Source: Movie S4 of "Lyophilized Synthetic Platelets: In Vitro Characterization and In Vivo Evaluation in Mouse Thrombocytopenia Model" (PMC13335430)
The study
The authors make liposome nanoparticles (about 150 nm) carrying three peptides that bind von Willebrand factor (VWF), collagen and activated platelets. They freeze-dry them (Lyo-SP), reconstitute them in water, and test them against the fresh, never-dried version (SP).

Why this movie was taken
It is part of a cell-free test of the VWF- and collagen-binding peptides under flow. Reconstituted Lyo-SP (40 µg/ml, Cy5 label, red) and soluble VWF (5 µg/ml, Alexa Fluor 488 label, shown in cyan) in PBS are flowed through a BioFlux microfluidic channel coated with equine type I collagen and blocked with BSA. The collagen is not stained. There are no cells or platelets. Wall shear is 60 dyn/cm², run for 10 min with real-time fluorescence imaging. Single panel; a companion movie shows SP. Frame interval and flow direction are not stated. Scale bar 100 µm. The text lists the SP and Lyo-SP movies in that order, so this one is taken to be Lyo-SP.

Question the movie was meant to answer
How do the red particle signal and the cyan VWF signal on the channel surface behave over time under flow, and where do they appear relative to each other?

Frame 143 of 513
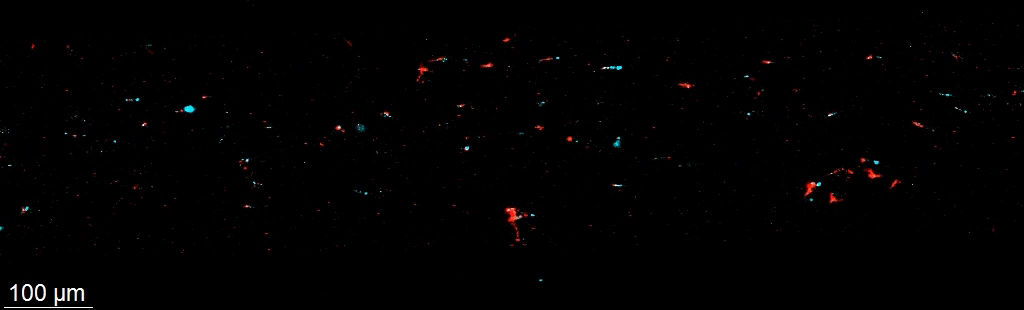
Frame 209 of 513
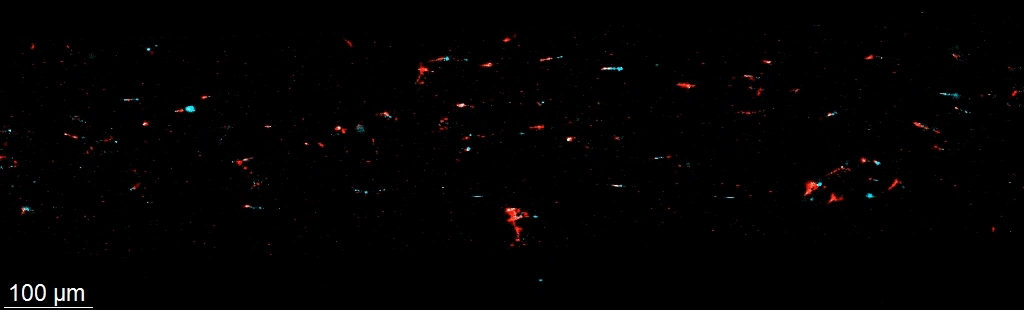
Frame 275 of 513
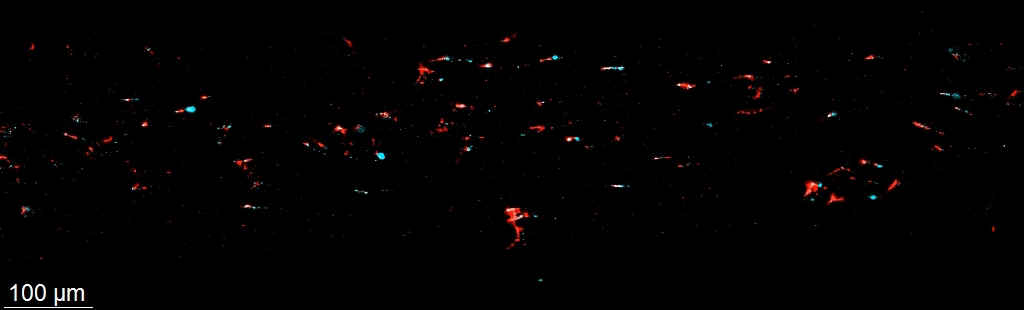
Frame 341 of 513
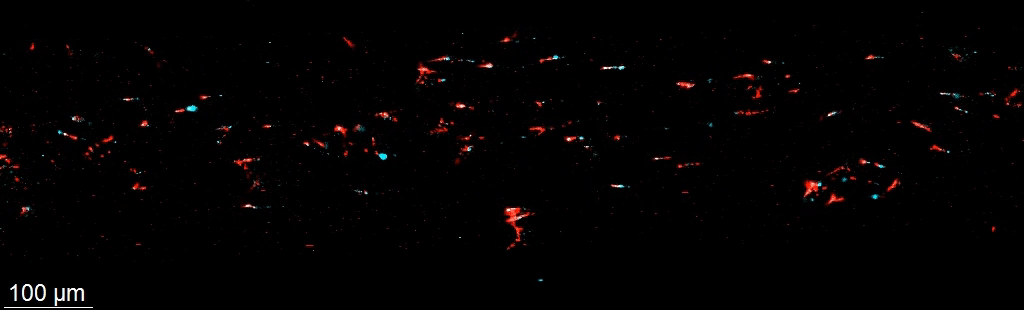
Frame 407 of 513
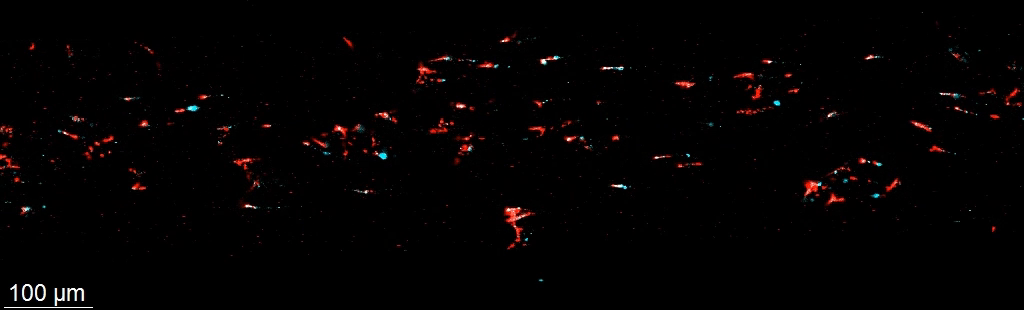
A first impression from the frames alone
VWF-rich deposits lie mostly along the channel axis, while many Cy5-rich deposits are oblique, forked or curved. Seen: the most VWF-rich elongated deposits are short streaks nearly parallel to the channel. Deposits with little visible VWF include the branched deposit, the arc, the late curved band and several oblique rows. Inference: there may be two attachment modes, one along shear-aligned VWF and one along randomly oriented collagen fibres. Established knowledge: high shear can extend VWF multimers along the flow. If the split holds, deposit orientation could report the binding mode even though collagen is unstained. Axial Cy5-only deposits and the oblique VWF stripe in the mixed deposit are exceptions.

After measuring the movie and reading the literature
VWF-rich particle deposits line up with the channel
In two movies of a collagen-coated flow channel, patches of artificial platelets holding more of the clotting protein VWF tend to lie along the channel and lengthen towards one end, while patches with little VWF point in more varied directions; the difference is graded, and whether VWF, the flow or hidden aligned collagen causes it was not tested.

VWF is a long adhesive protein that binds collagen and is pulled open by flow. The first reader saw that VWF-rich deposits lie along the channel while many particle-rich ones do not, and proposed two ways of attaching.

What would decide the cause cannot be run here: no movie lacks VWF, uses single-peptide particles, or shows collagen under the particles.

The observation holds. Of deposits with a VWF share above 0.35, 12 of 14 lie within 20 deg of the axis in this movie and 20 of 24 in the fresh-particle movie M3; below 0.25, 14 of 31 and 7 of 24 do. The rank correlation is -0.47 and -0.44, holds when angle and outline come from the particle channel alone, at 12 of 12 settings, and survives correction for size, brightness, age and position. It explains only a fifth of the variation, weakens among small deposits here (p 0.13 at one threshold, 0.03 at another), and VWF share is continuous, not two groups. The 'near one edge' detail fails.

The interpretation is half right. Collagen is not randomly oriented: in M2, where it is stained, about three quarters runs within 20 deg of the axis, consistent with coating under flow. Axial streaks could sit on axial fibres. That rival stands.

Two measurements lean towards flow-pulled VWF. First, the red signal grows mainly to the right in 19 of 27 VWF-high deposits (2 left) against 5 of 28 VWF-low ones (9 left); in M3, 22 of 35 (4 left) against 12 of 35 (8 left). The group difference holds at 12 of 12 settings without a vertical counterpart; within axial deposits alone it is significant in 7 of 12, so some of it may follow from alignment itself. Second, without particles in M2, 17 of 24 VWF deposits lie closer to the axis than to the local collagen; 14 of 18 settings reach p<0.05. Seven of 24 do not, and the collagen angle is noisy.

Flow direction is not stated, so 'downstream' is inferred. The most economical reading is graded: anchor on collagen, a VWF tail along the flow that also holds particles, and collagen-shaped deposits where VWF is scarce. Stretching, cause and peptide roles are untested.

The paper prints what looks like this field in Fig. 3A but measures total fluorescence; no orientation statement was found, and the S6-S8 images could not be opened. That tethered VWF elongates in flow is established. This is a real, modest, new case of a known kind, limited to two movies.

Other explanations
1. Collagen geometry alone, about 0.35. VWF-rich streaks lie on long axial fibres and Cy5-rich deposits on tangles. For: collagen is NOT randomly oriented; in M2 74% of oriented collagen pixels and about 80% of elongated collagen objects lie within 20 deg of the axis, and VWF pixels are mostly on collagen (77% vs 20% baseline at threshold 30). Against: VWF in M2 is near oblique collagen more often (19% of pixels at >45 deg) than axial collagen (5.5% at <10 deg), though tangles are brighter; VWF tends to follow the axis more than local collagen; a fixed fibre does not by itself give one-sided growth, though upstream anchoring on it could. Not excluded, because M4 collagen is unstained.
2. Two distinct attachment modes as first proposed, about 0.12. Predicts two populations; VWF fraction is not bimodal and low-VWF deposits carry cyan.
3. Measurement artefact (outline set by cyan tail, size, saturation, offset, bleed-through), about 0.03. Red-only masks, partial correlations and thresholds keep the effect. Median red/cyan offset is 0.3-0.5 px. Neither channel obligatorily bleeds into the other: some bright red pixels have B/R near 0 in M4 and 0.05 in M3, some bright cyan pixels R/B 0 to 0.03. Low VWF fractions may still be inflated by compression.

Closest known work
Nearest opened: PMC5567343 (passages): single tethered VWF molecules elongate reversibly in flow (20-1280 dyn/cm2; 1.0-6.5 um). Same: tethered VWF extends under comparable shear. Differs: single molecules on streptavidin, no collagen or particles, much shorter than these deposits.
PMC6696590 (opened by keyword only, no match for fibre or orientation terms; abstract read): VWF-A1 nanoparticles on collagen-VWF in a stenosis model; regional adhesion.
PMC13335430 (source, opened): same data, no orientation analysis found.
Abstract only, not opened: PMC11341749 (model of VWF elongation and orientation), PMC3612042 (VWF strings on endothelium), PMC8887745 and PMC11468977 (microfluidic flow aligns collagen). Reports of VWF fibres on collagen at very high shear are recalled from memory; searches did not return them.
Left as new: the measured link between VWF share, direction and one-sided growth of synthetic-platelet deposits, in two movies.

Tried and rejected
Cyan tail creating the angle (red-only angles and masks give the same). Size, brightness, age, y position (partial correlation persists). Channel-edge location (none). Two-population split (not bimodal). Arrival order as a rule: cyan first in 34 of 64 deposits in M4 but red first in 60 of 76 in M3, and it depends on display scaling, so no claim. Different red and cyan directions inside one deposit: about 2 deg, weak in M4 (p 0.04) and absent in M3. Strong use of the M2 comparison: dropped to 'favours', as 4 of 18 settings miss p<0.05.

